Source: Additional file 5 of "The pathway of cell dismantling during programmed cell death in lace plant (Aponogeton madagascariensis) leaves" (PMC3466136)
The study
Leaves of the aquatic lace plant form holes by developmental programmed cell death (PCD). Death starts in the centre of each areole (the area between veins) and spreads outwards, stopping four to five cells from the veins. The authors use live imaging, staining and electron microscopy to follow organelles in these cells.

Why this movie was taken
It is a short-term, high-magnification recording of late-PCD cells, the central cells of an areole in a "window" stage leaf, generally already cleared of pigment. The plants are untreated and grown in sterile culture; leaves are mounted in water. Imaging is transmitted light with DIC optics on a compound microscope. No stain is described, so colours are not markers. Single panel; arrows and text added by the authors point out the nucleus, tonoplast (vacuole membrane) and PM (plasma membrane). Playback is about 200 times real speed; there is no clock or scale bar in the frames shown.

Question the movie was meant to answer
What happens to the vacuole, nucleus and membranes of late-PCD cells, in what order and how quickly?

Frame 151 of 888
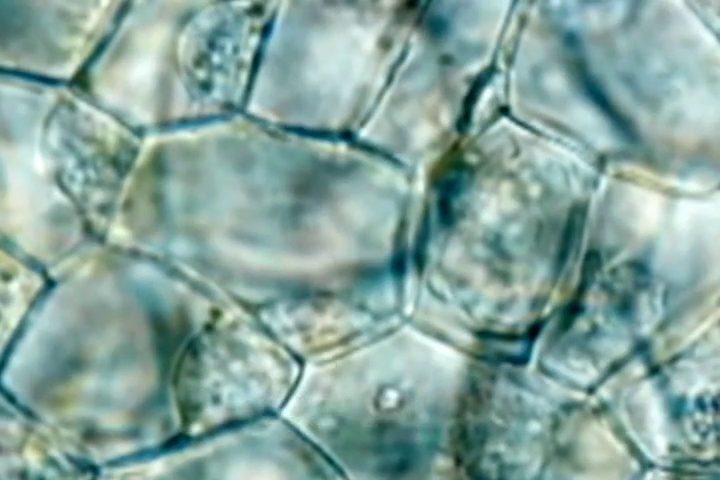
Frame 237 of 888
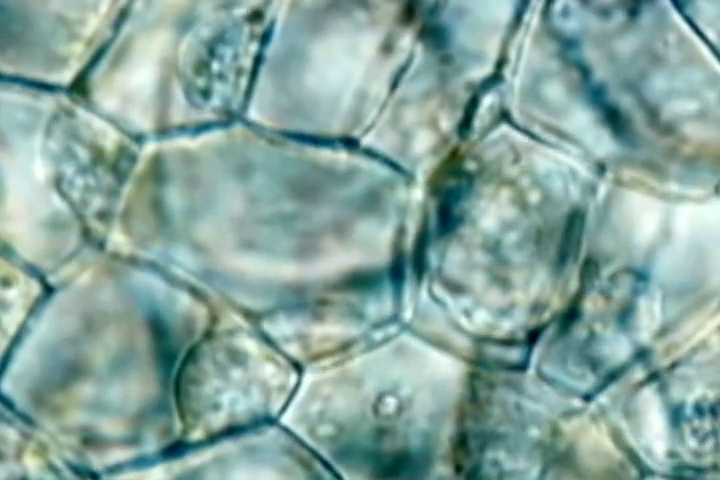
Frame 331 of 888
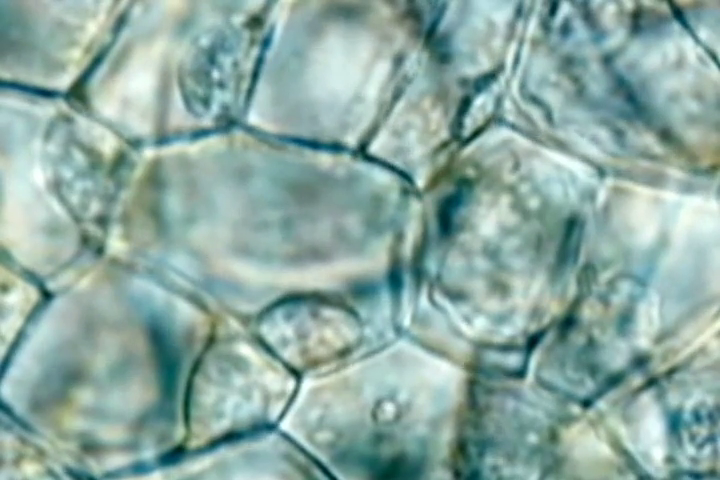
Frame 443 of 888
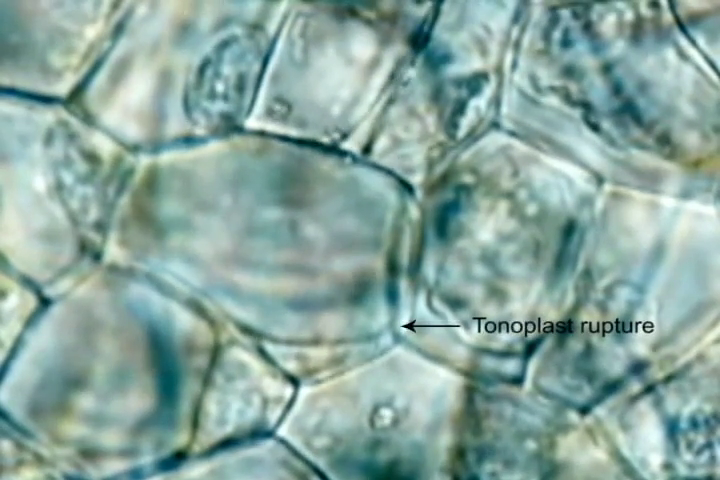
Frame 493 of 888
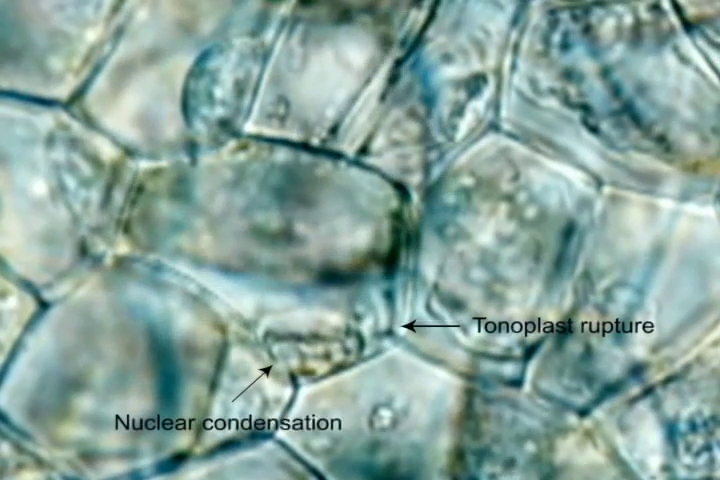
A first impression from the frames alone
The nuclear pocket springs back to a near-spherical dome and then slowly flattens before vacuole failure. The authors' label suggests one-way displacement of the nucleus by vacuolar swelling. Instead the pocket flattens early (frames 1-79), is low at 254, stands as a sharp dome by 279 and almost a sphere at 304, then sinks over roughly 130 frames. The fast rise and slow fall resemble a relaxation cycle. A sudden drop in vacuole volume or pressure (brief leak and reseal, or abrupt water loss) followed by slow osmotic refilling would give this shape. Active cytoskeletal pulling on the nucleus, or movement in depth, are alternatives. The vacuole may therefore fail after reversible pressure excursions rather than one steady swelling.

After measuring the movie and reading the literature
Dying cell's nucleus springs back before vacuole bursts
In one dying lace-plant leaf cell, the nucleus that the vacuole presses against the wall springs part of the way back toward a round shape twice before it is finally flattened and the vacuole bursts; what causes this is untested.

What is missing comes first: no z-stack, vacuole-volume measurement or neighbour ablation exists, so the cause cannot be tested. What is seen is a change of outline in one cell, twice.

Late-dying lace-plant cells are described as following a one-way path: the vacuole swells, the nucleus is pressed against the plasma membrane, the tonoplast breaks (Fig. 8). In the central cell of this movie it is not one-way. The nucleus starts as a dome and is flattened. Between frames 257 and 261 a dome reappears; it narrows and rounds until about 290-311, sinks from 313, and lies under a taut tonoplast by about 407-443. Rupture comes at about 473. If playback is 30 frames per second at the stated 200x, onset takes seconds, the rise minutes and the fall about a quarter of an hour. The first reader missed a smaller cycle: press-down at 99-111, rebound at 115-139.

A splice and a field-wide focus change are excluded. But the pocket alone sharpens by a quarter at 259 and its outline grows by about 28% by 303, so a local shift or roll in depth remains a serious rival.

The leak-and-refill idea is only partly supported. Walls move at this cell's own rupture and near 350, but not at 259. A large turgor loss is unlikely; a small volume change would be invisible.

I favour passive relief and return of the vacuole's load, at about 40%. Neighbouring cells fail in steps, and the press-downs (105, 237-247) and final decline (313) coincide with such steps; a post-hoc shift test gives P of 0.02-0.04 with hand-picked events. Several results go against neighbours as the trigger. The first rebound begins at about 113-115 with no step within 4 frames, so only 1 of 2 onsets lies near one. Most of the 19 steps match no breakpoint. The change at 259 lies within the focal cell's outline. An adjacent pocket reverses at 752 in the opposite order without a visible trigger.

The pattern occurs in 1 of 6 pockets kymographed: this cell, not three others here and not two in S6. Neither the source passages nor six searches describe it. The nearest opened paper is the source itself; new is the two-fold partial rebound before rupture in its own cell. Z-stacks with tonoplast and nuclear markers would decide.

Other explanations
1. Nucleus or pocket rolling or shifting in depth, with or without snapping of a strand or adhesion. About 30%. For: top edge blurred and banded at 51-257, sharp at 259-331; abrupt onset; outline area rises from about 4560 to 5840 px2, as if more of the body entered the plane; pocket-only sharpening. Against: it narrows and rounds while staying sharp, then flattens again under a sharp tonoplast. Needs z-stacks, which do not exist; not separable here.
2. First reader's idea: sudden loss of vacuole volume or pressure (leak and reseal), then slow refilling. About 15%. For: fast rise, slow fall. Against: walls move visibly at rupture (about 473) and the top wall bows near 350, but at 259 no focal wall steps (top wall 0.26 vs median 0.26 px). A large turgor loss is unlikely; a small leak or volume change is not excluded.
3. Active cytoskeletal pulling. About 8%. The paper places actin breakdown before vacuolar swelling (Fig. 8). Not tested here.
4. Focus change, splice or drift of the whole field. About 2%; rejected by the controls.
Remainder: unknown.

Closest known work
Nearest opened: PMC3466136 (source, passages), same cell and same flattening before rupture, described as one-way. New beyond it: two partial rebounds before rupture in that one cell.
PMC4302576 (opened, passages): vacuole swells and displaces the nucleus toward the PM before tonoplast collapse; no rebound in the returned passages.
PMC6817616 (opened, one passage): lace plant autophagy; nothing relevant found.
PMC1190192 (not opened, abstract only): tonoplast and vacuole dynamics under osmotic stress; not a dying cell's nucleus.
PMC4844282 (not opened, abstract only): plasmolysis is vacuole-driven and reversible; imposed stress, not spontaneous.
PMC8222917 (not opened): review of plant nuclear shape.
Six literature searches found no nuclear rebound before tonoplast rupture; open-access titles and abstracts only.

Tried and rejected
Splice at 259: rejected by drift continuity. Field focus change: rejected. Large turgor loss at 259: no wall step, while the same kymographs show rupture at 473 and a neighbour change near 350. Repeat in S6: 0 of 2. Repeat in other pockets of this movie: 0 of 3 in the same form. Neighbour failure as trigger of the rebounds: not supported; 1 of 2 onsets near a step and no trigger at 752. Automatic apex tracking failed over part of the rise; the kymograph was read by eye. The first script crashed on memory and was rerun.

